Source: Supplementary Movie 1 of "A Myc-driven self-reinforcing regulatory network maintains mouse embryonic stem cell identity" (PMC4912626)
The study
The authors grow mouse embryonic stem cells (ESCs, R1 line) either with the growth factor LIF or without LIF but with a drug-activated Myc protein (MycER, switched on by 4-hydroxytamoxifen). They compare self-renewal, proliferation, gene expression and chromatin.

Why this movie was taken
It is the LIF condition, at passage 1, of live imaging used for single-cell tracking; a matching movie shows the Myc condition. The caption does not say whether these cells carry MycER. Cells express a fluorescent histone H2B, which marks chromatin (the caption says H2B-mCherry, the methods say H2B-eGFP). One grey-scale panel, without labels, clock or scale bar. The methods give a 20x objective, 37 °C, 5% CO2, one image every 20 min for 48 h; the file has 125 frames, which at 20 min would be about 41 h, so its exact time span is unsure.

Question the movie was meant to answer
How do individual ESCs grown in LIF behave over time, including whether, when and how they divide, and what arrangement do their descendants take?

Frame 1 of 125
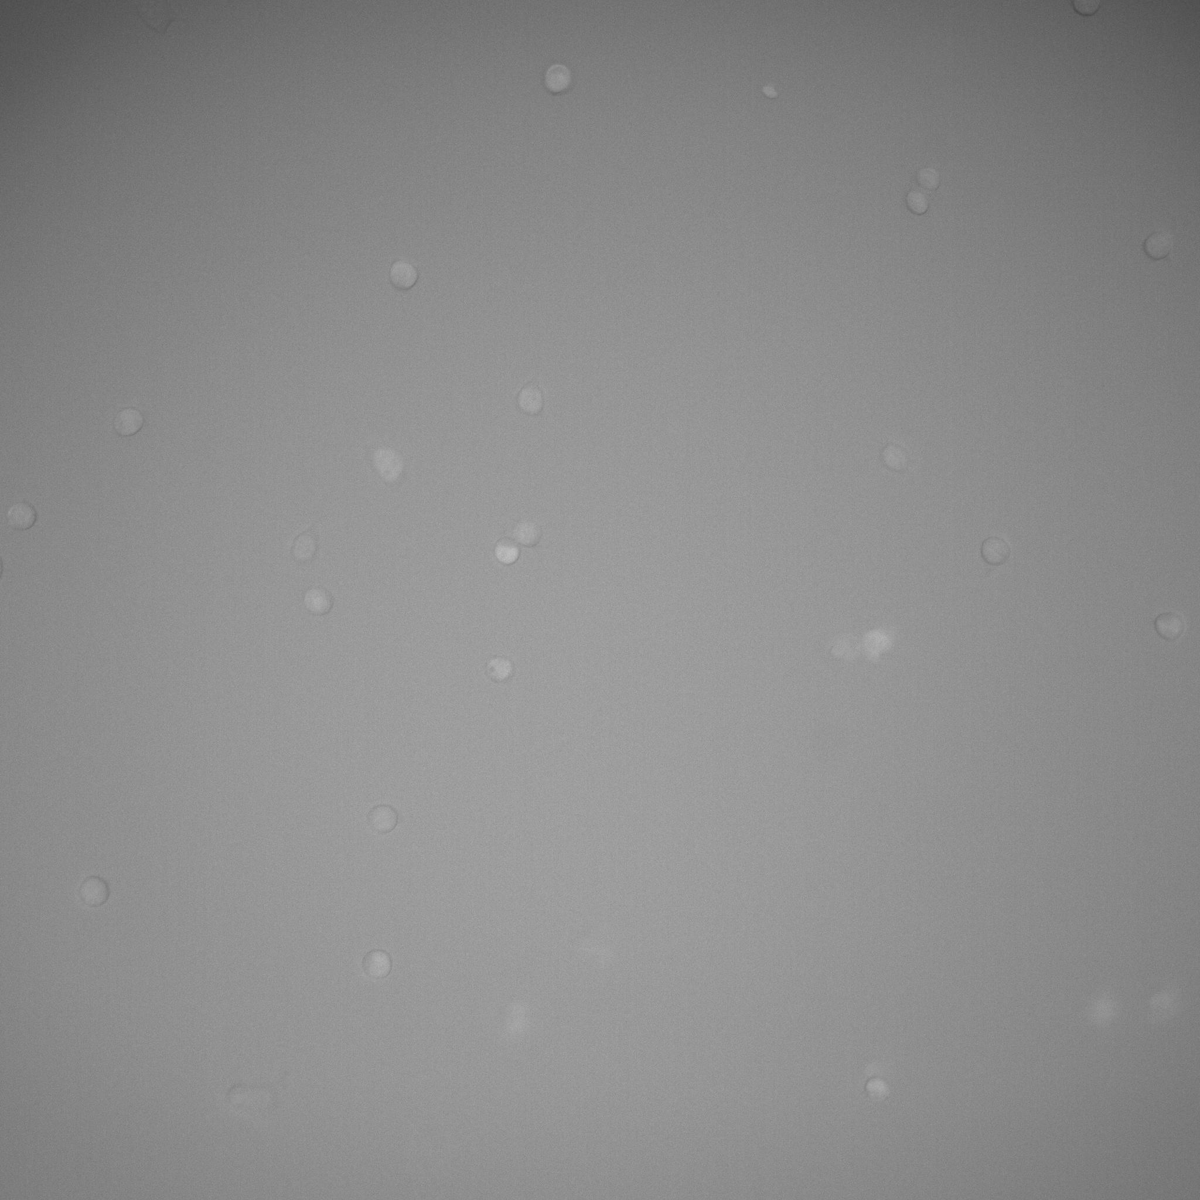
These mouse ESCs have just begun life as separate cells: about two dozen lie scattered across the field, nearly all round and smooth-edged with no visible protrusions, as expected of dissociated cells that have not yet spread on the substrate. Since almost all share this shape, rounding here probably reflects recent plating rather than mitosis. A few sit in pairs, which could be recent sisters, incompletely separated cells or chance neighbours. Several blurred cells lie out of focus, perhaps still settling or floating.

From other work, LIF acts through its receptor and gp130 to activate STAT3 (PMC4197444), supporting the pluripotency network and holding back differentiation. In serum and LIF, mouse ESCs cycle in about 11 to 14 hours with a G1 of only about 2 hours (PMC6541595), and E-cadherin holds their descendants together in compact colonies (PMC1762325). Tracking H2B should show whether each founder divides, rests or dies, and whether its progeny stay together, giving a baseline for the Myc condition.

H2B signal is faint and uneven, with a few cells brighter than their neighbours, which could mean variable reporter expression or condensed chromatin in mitotic or dying cells. The image also seems to include cell outlines from transmitted light, and I cannot resolve chromosomes or assign cell-cycle stages. No colony exists yet.

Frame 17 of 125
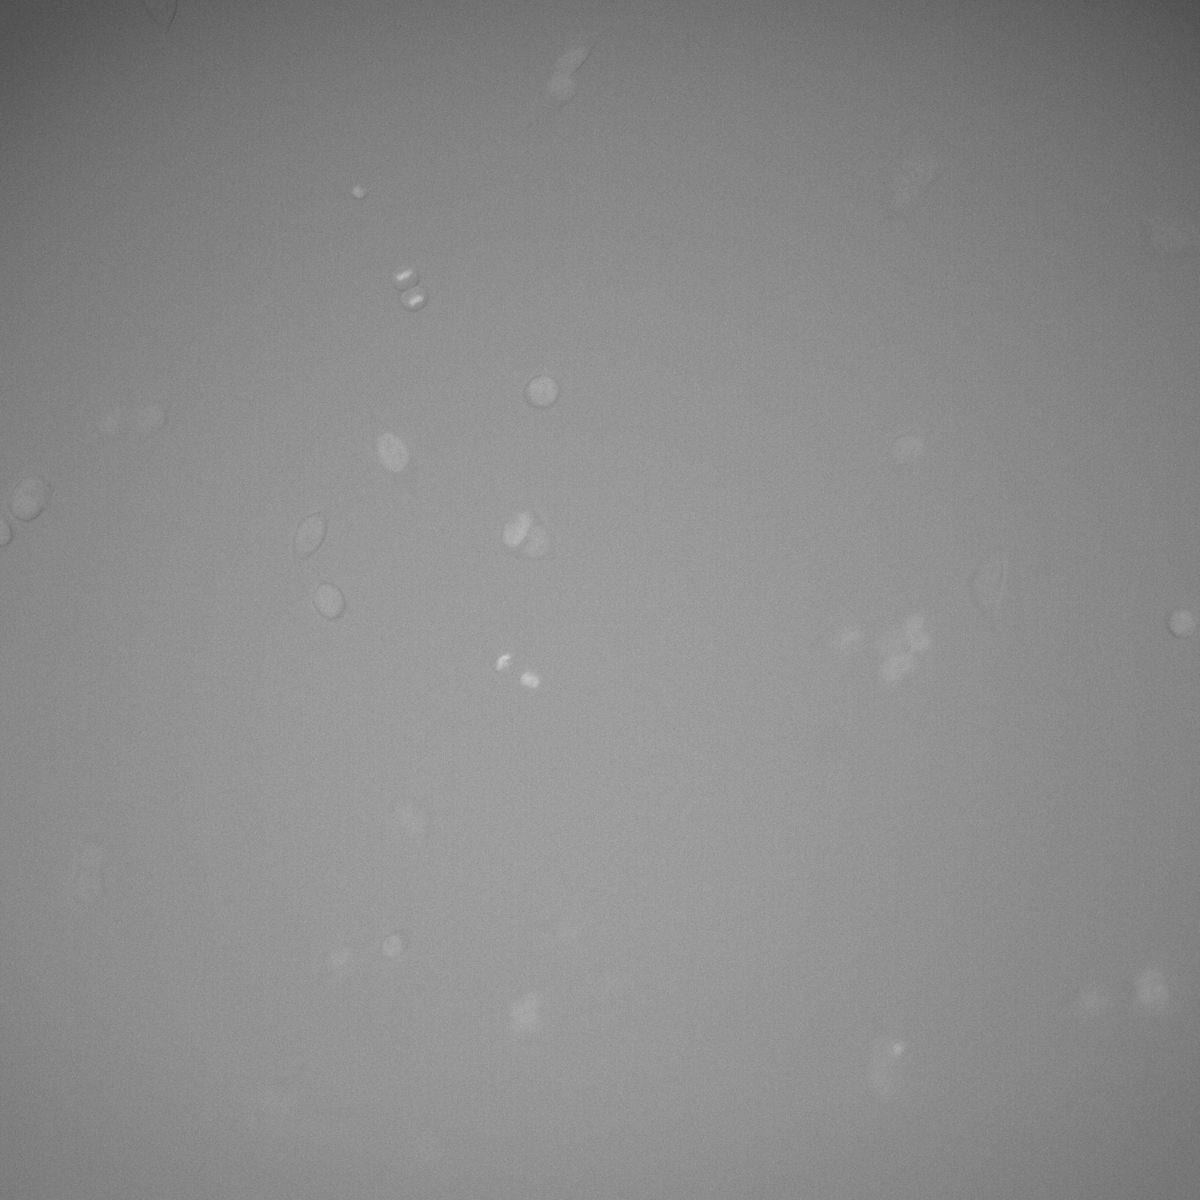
Individual ESCs are attaching, spreading and entering their first divisions at different times, over roughly 5 h at the nominal interval. Several founders, including one near the top edge and one at the left, have become two adjacent cells. Just above the centre-left, one founder is in late anaphase or telophase: its H2B shows two parallel condensed bars in two already rounded daughters. Elsewhere, a metaphase-like plate appears in a rounded cell and gives way to diffuse chromatin within about 40 min, as expected of rapid mitosis. Daughters mostly stay close, but some separate: beside the right-hand group, one daughter stayed apart while its sister settled among the neighbours. Compact colonies have not formed.

Other founders remain single, and some are now oval or spindle-shaped, probably because integrin adhesions let them flatten onto the substrate.

One central founder probably died instead. Over about 1 h its chromatin gathered into a crescent against one side of the nucleus, without forming a plate, and it has stayed condensed for over 3 h while the cell outline shrank, which suggests apoptosis. The second bright, two-lobed body beside it is not its daughter: it drifted in from the right over about 40 min and settled there, so it is probably a loose remnant of another dead cell.

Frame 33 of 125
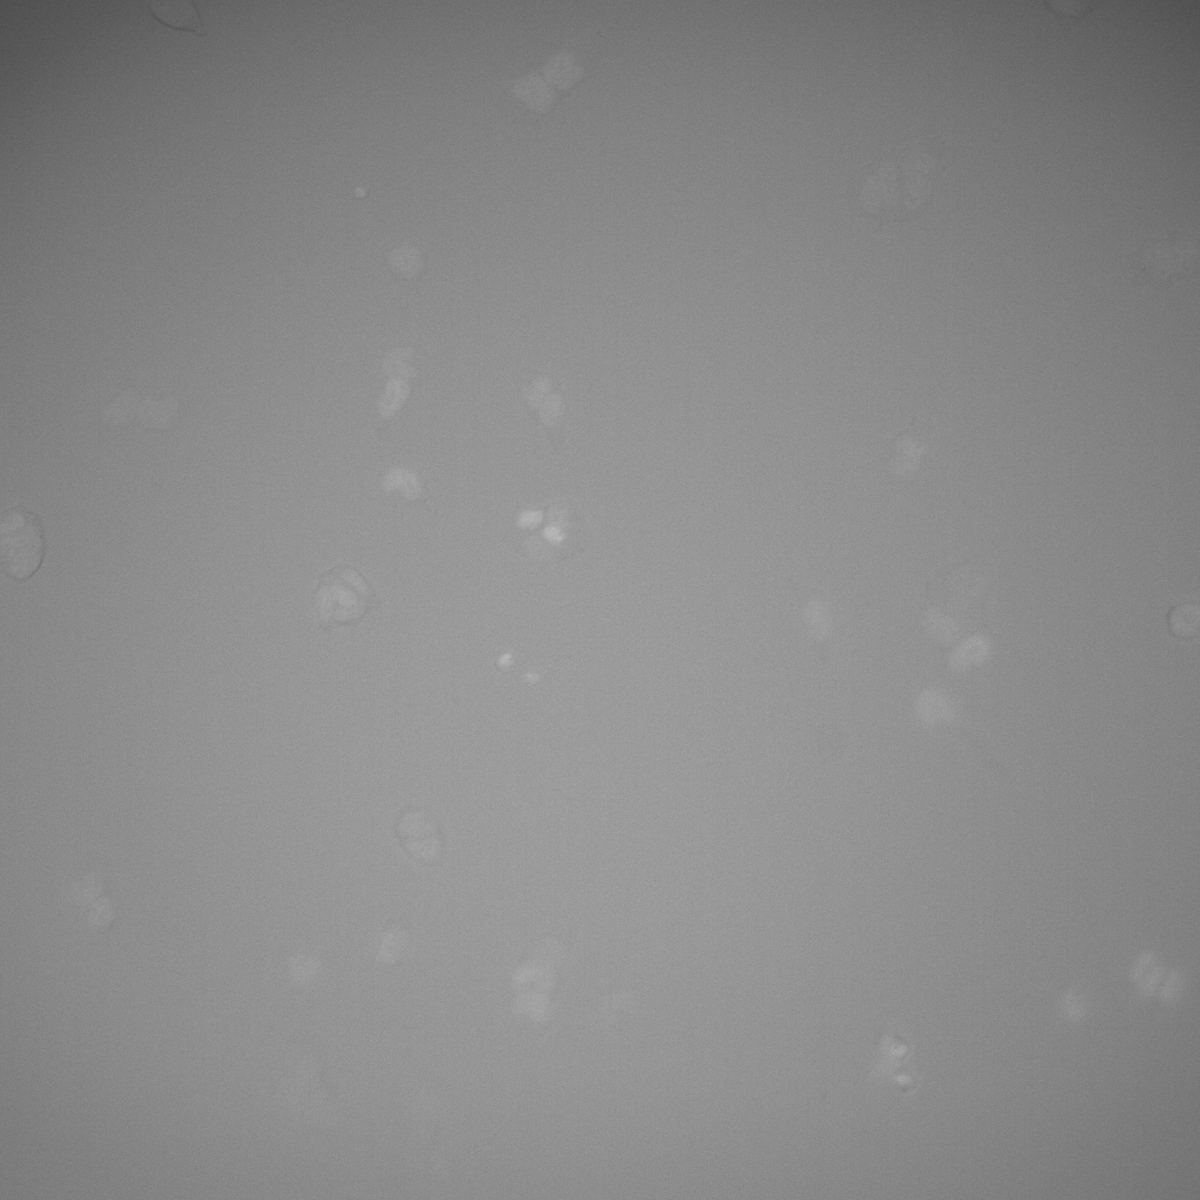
Most attached founders are now proliferating, each on its own schedule, and motility decides who becomes whose neighbour. The anaphase pair from the last note decondensed within about 1 h and separated: one sister stayed near the division site while the other moved away. The neighbouring founder then divided, and its daughters also parted. One now lies beside the migrating cell, so touching nuclei need not be sisters, and early clusters can mix clones. Other daughters, such as those at the lower right, remain paired, perhaps through E-cadherin.

In the central pair, both cells have now divided, about 2.7 h apart. The dim partner formed a plate first (frames 21 to 22) and left two dim daughters; the brighter cell then condensed its chromatin and within about 40 min separated into two compact bright nuclei (frames 29 to 31). For each this is the first division since filming began. Each passes its own H2B brightness to its daughters, so the pair was probably a chance meeting rather than sisters. The two left-hand neighbours have gathered into a tight cluster, with mitotic plates about 2.7 h apart.

The suspected dead founder and the loose body beside it have neither decondensed nor moved, and both are losing H2B signal, which strengthens the case for death.

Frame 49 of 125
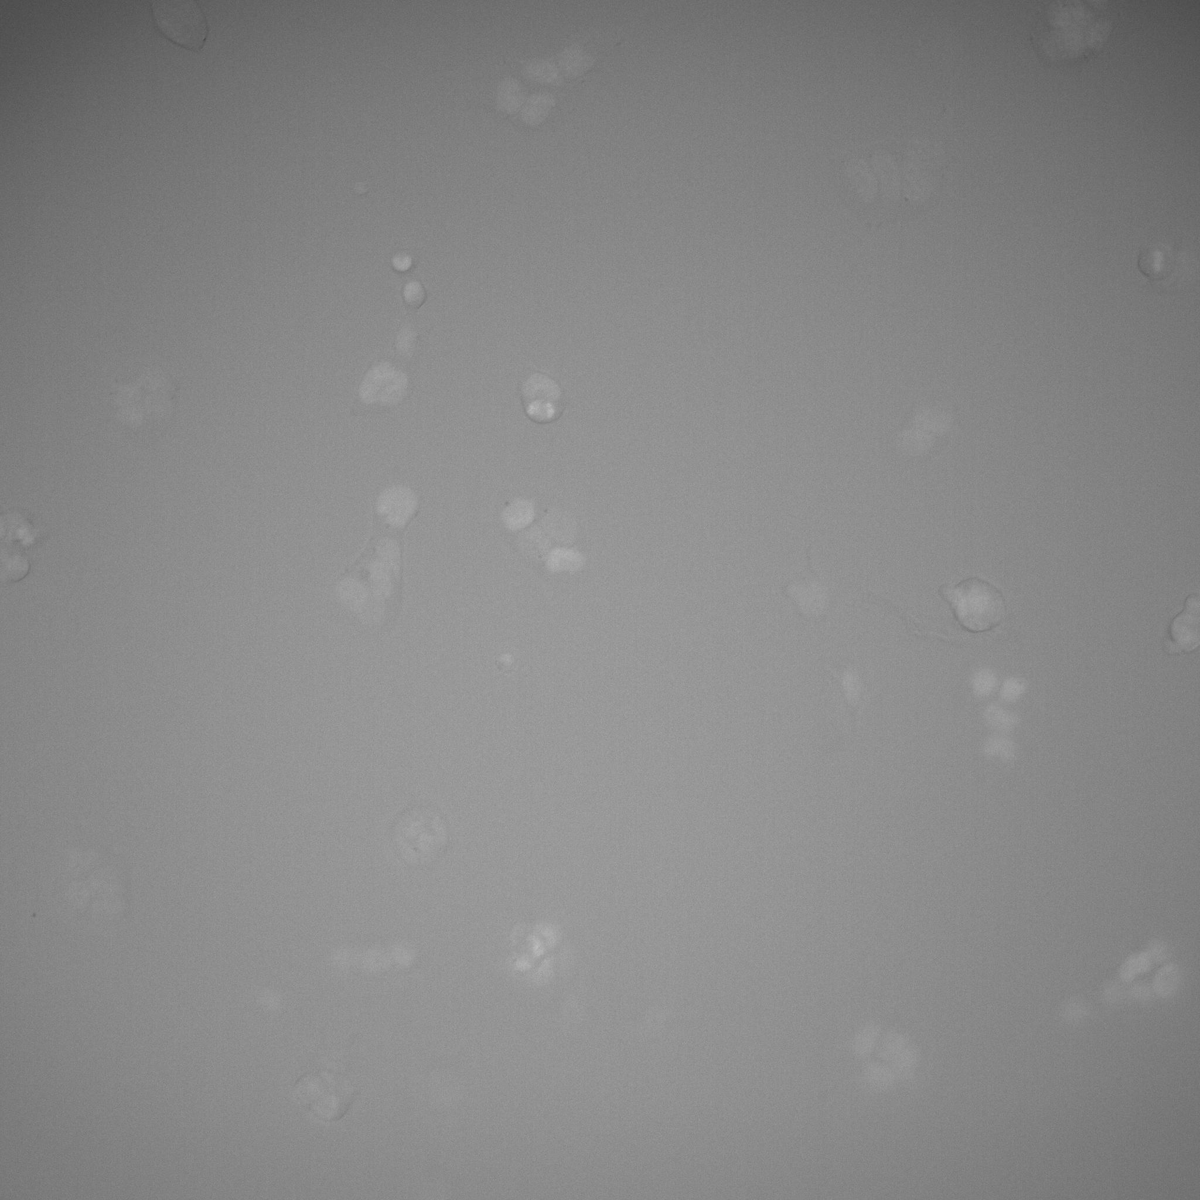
After about 2 h with almost no condensed chromatin, the ESCs have entered a concentrated burst of divisions, and small multicellular groups are forming. At the top, two sisters born around frame 13 both divided at frames 43 to 44, making four adjacent nuclei after about 10 h at the nominal interval, slightly under the 11 to 14 h reported for ESCs in serum and LIF (PMC6541595). The two sisters seen in anaphase at frame 17 also divided within about 20 min of each other, at frames 48 to 49, although one had migrated away to touch another clone. Matching times in separated sisters suggest that timing is partly inherited.

Sister behaviour still varies in space. In the right-hand group, the lowest cell's anaphase bars decondensed within about 40 min into neighbouring daughters, and the cell above then divided too. The daughters of the single cell beside this group drifted apart, probably by migrating before adhesion held them. Colonies may therefore grow through both local division and movement.

The loose body beside the suspected dead founder has lost its signal, and the founder's condensed chromatin has faded to less than half its brightness at frame 17, further supporting death. A plate near the right edge shows that divisions continue.

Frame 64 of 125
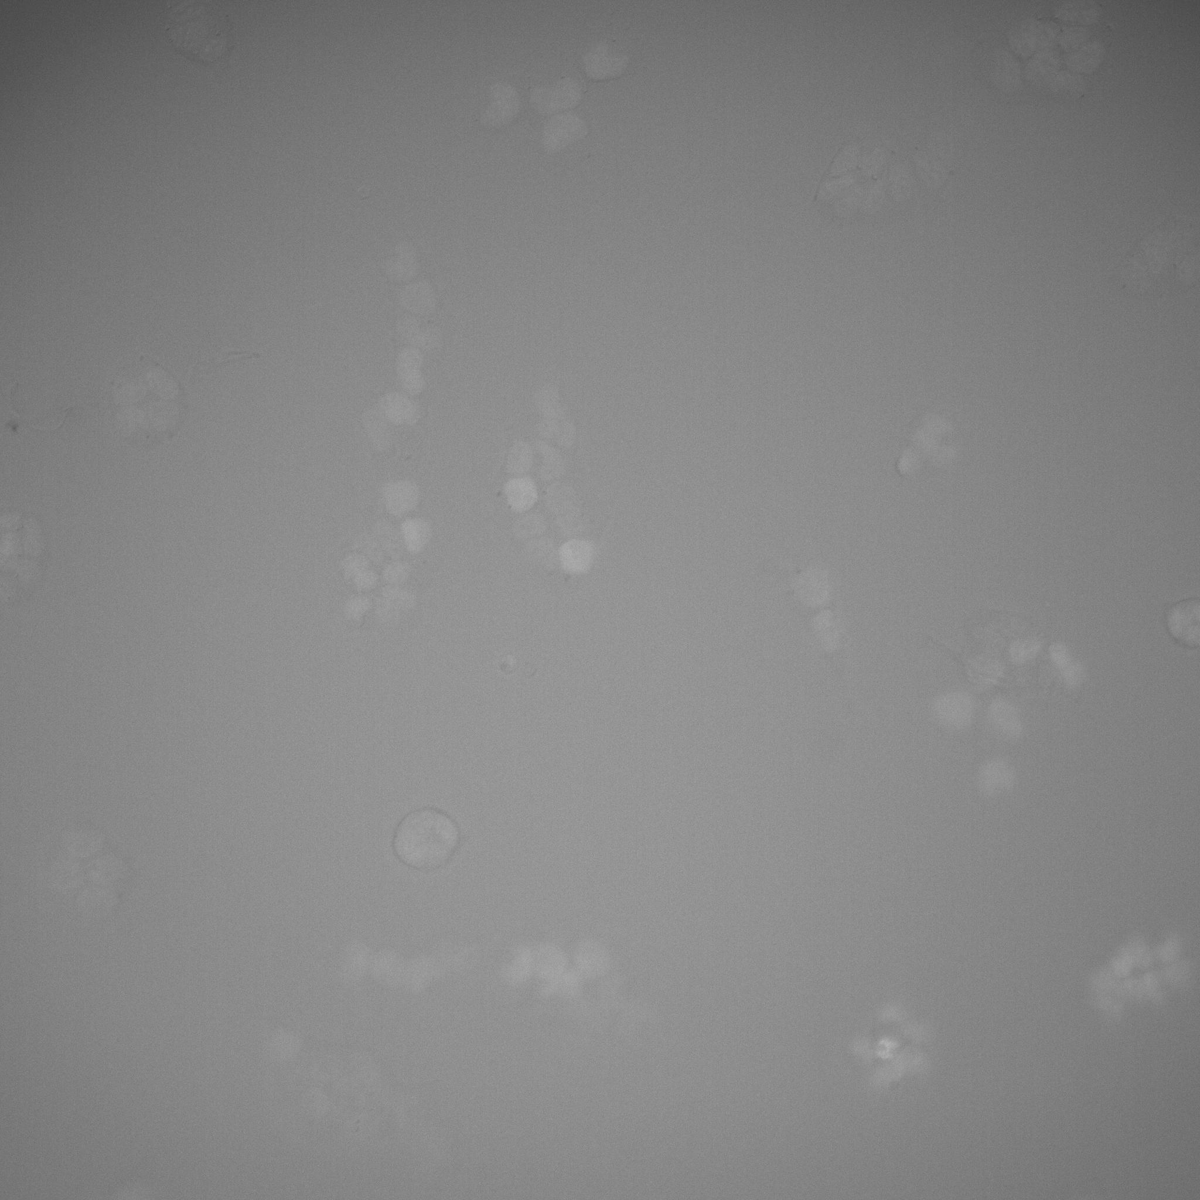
Most lineages are now turning pairs and small groups into colonies, through divisions staggered over about 5 h. In the lower-right cluster, two cells reached metaphase together and became four daughters within about 20 min; about 1 h later a third plate formed inside the cluster, so the one bright body still there is most likely the end of that mitosis. In the central group, the two dim sisters born around frame 23 divided within about 20 min of each other, about 10 h later, while the two brighter cells stayed in interphase. In the left-of-centre cluster, the upper cell produced two daughters that stayed adjacent, and a cell below divided about 2 h later.

Arrangement reflects adhesion competing with movement. The two compact bodies at the upper left quickly decondensed, confirming recent daughters, and lie in a chain of nuclei. The central groups have extended toward each other and now nearly merge, so that colony probably contains several founders' descendants. In the right-hand group, the compact nuclei enlarged and spread into a loose ring. Just beside it, a spindle-shaped cell migrated back up to a separate cell; the two can be followed from their birth near frame 41, so they are sisters and separation is reversible.

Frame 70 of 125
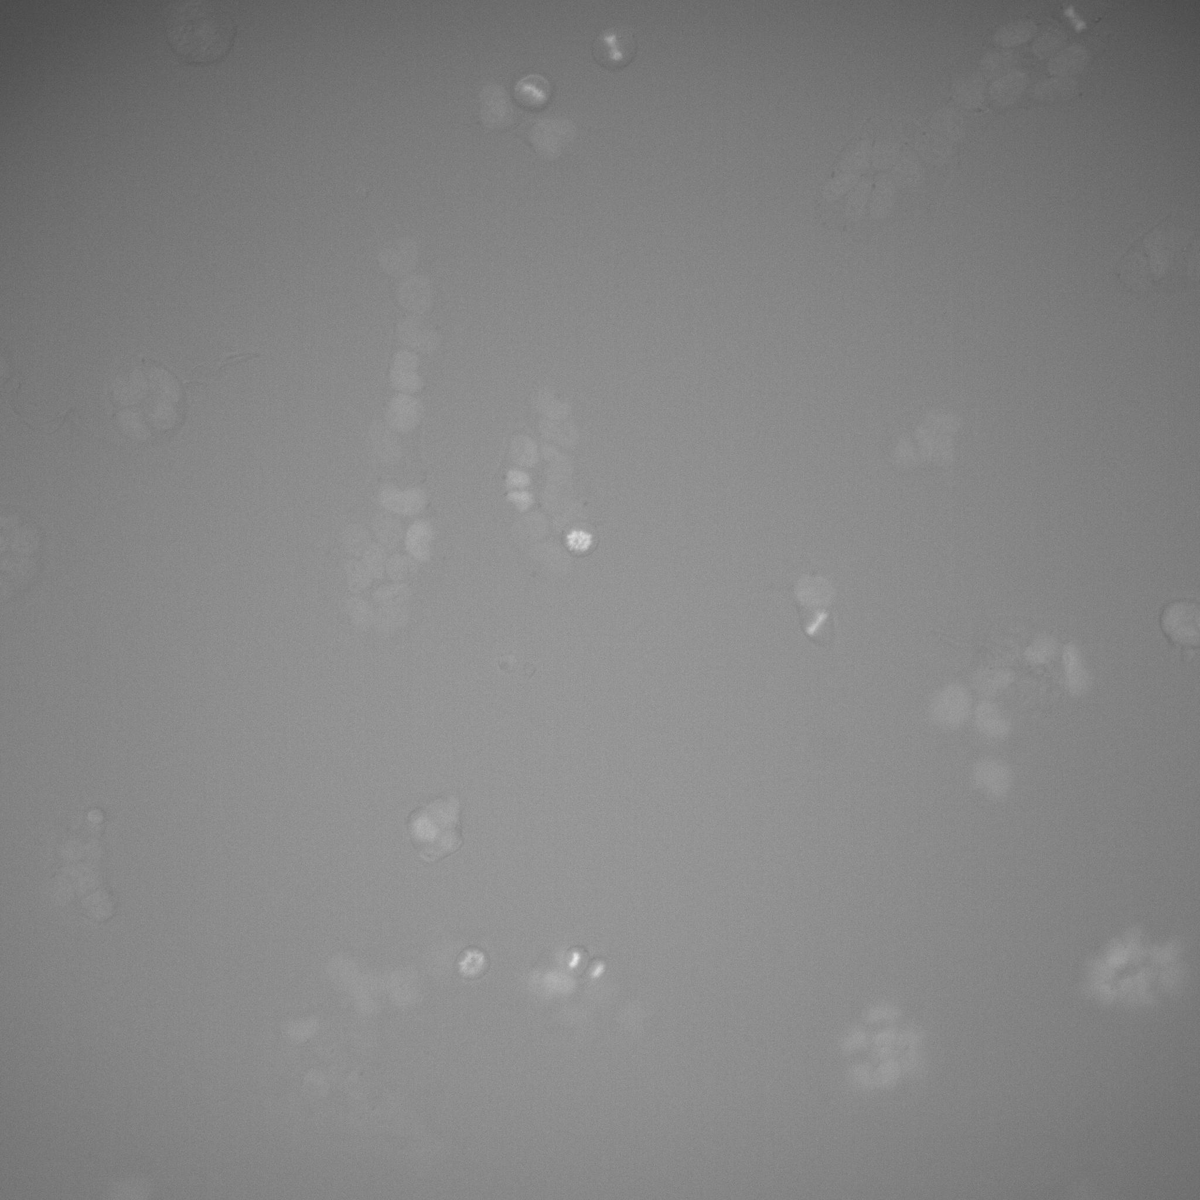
Many ESCs are entering mitosis as a new round of division starts, and sisters are only loosely synchronized. In the central colony, the two brighter sisters born around frame 31 enter mitosis about 40 min apart, giving the upper one a cycle of nearly 13 h, longer than the roughly 10 h of their dim neighbours. The upper one condenses its chromatin, forms a plate, separates two chromatin sets within about 1 h and is already decondensing into adjacent daughters. The lower one's plate turns from edge-on to a face-on rosette, so its spindle has probably rotated before anaphase. At the top, two of four relatives show metaphase-like figures in rounded cells while the others remain in interphase.

In the lower-right cluster, the leftover bright body was gone within about 20 min, favouring completed mitosis over death.

A large smooth-edged rounded body, lower left of centre, broke into four round bodies within about 20 min, each with its own H2B, then regathered. It held two nuclei until about frame 38 and divided around frames 39 to 42, so it is a compact colony of about four cells. They probably rounded up together for mitosis about 9 to 10 h later, although I see no clear plates.

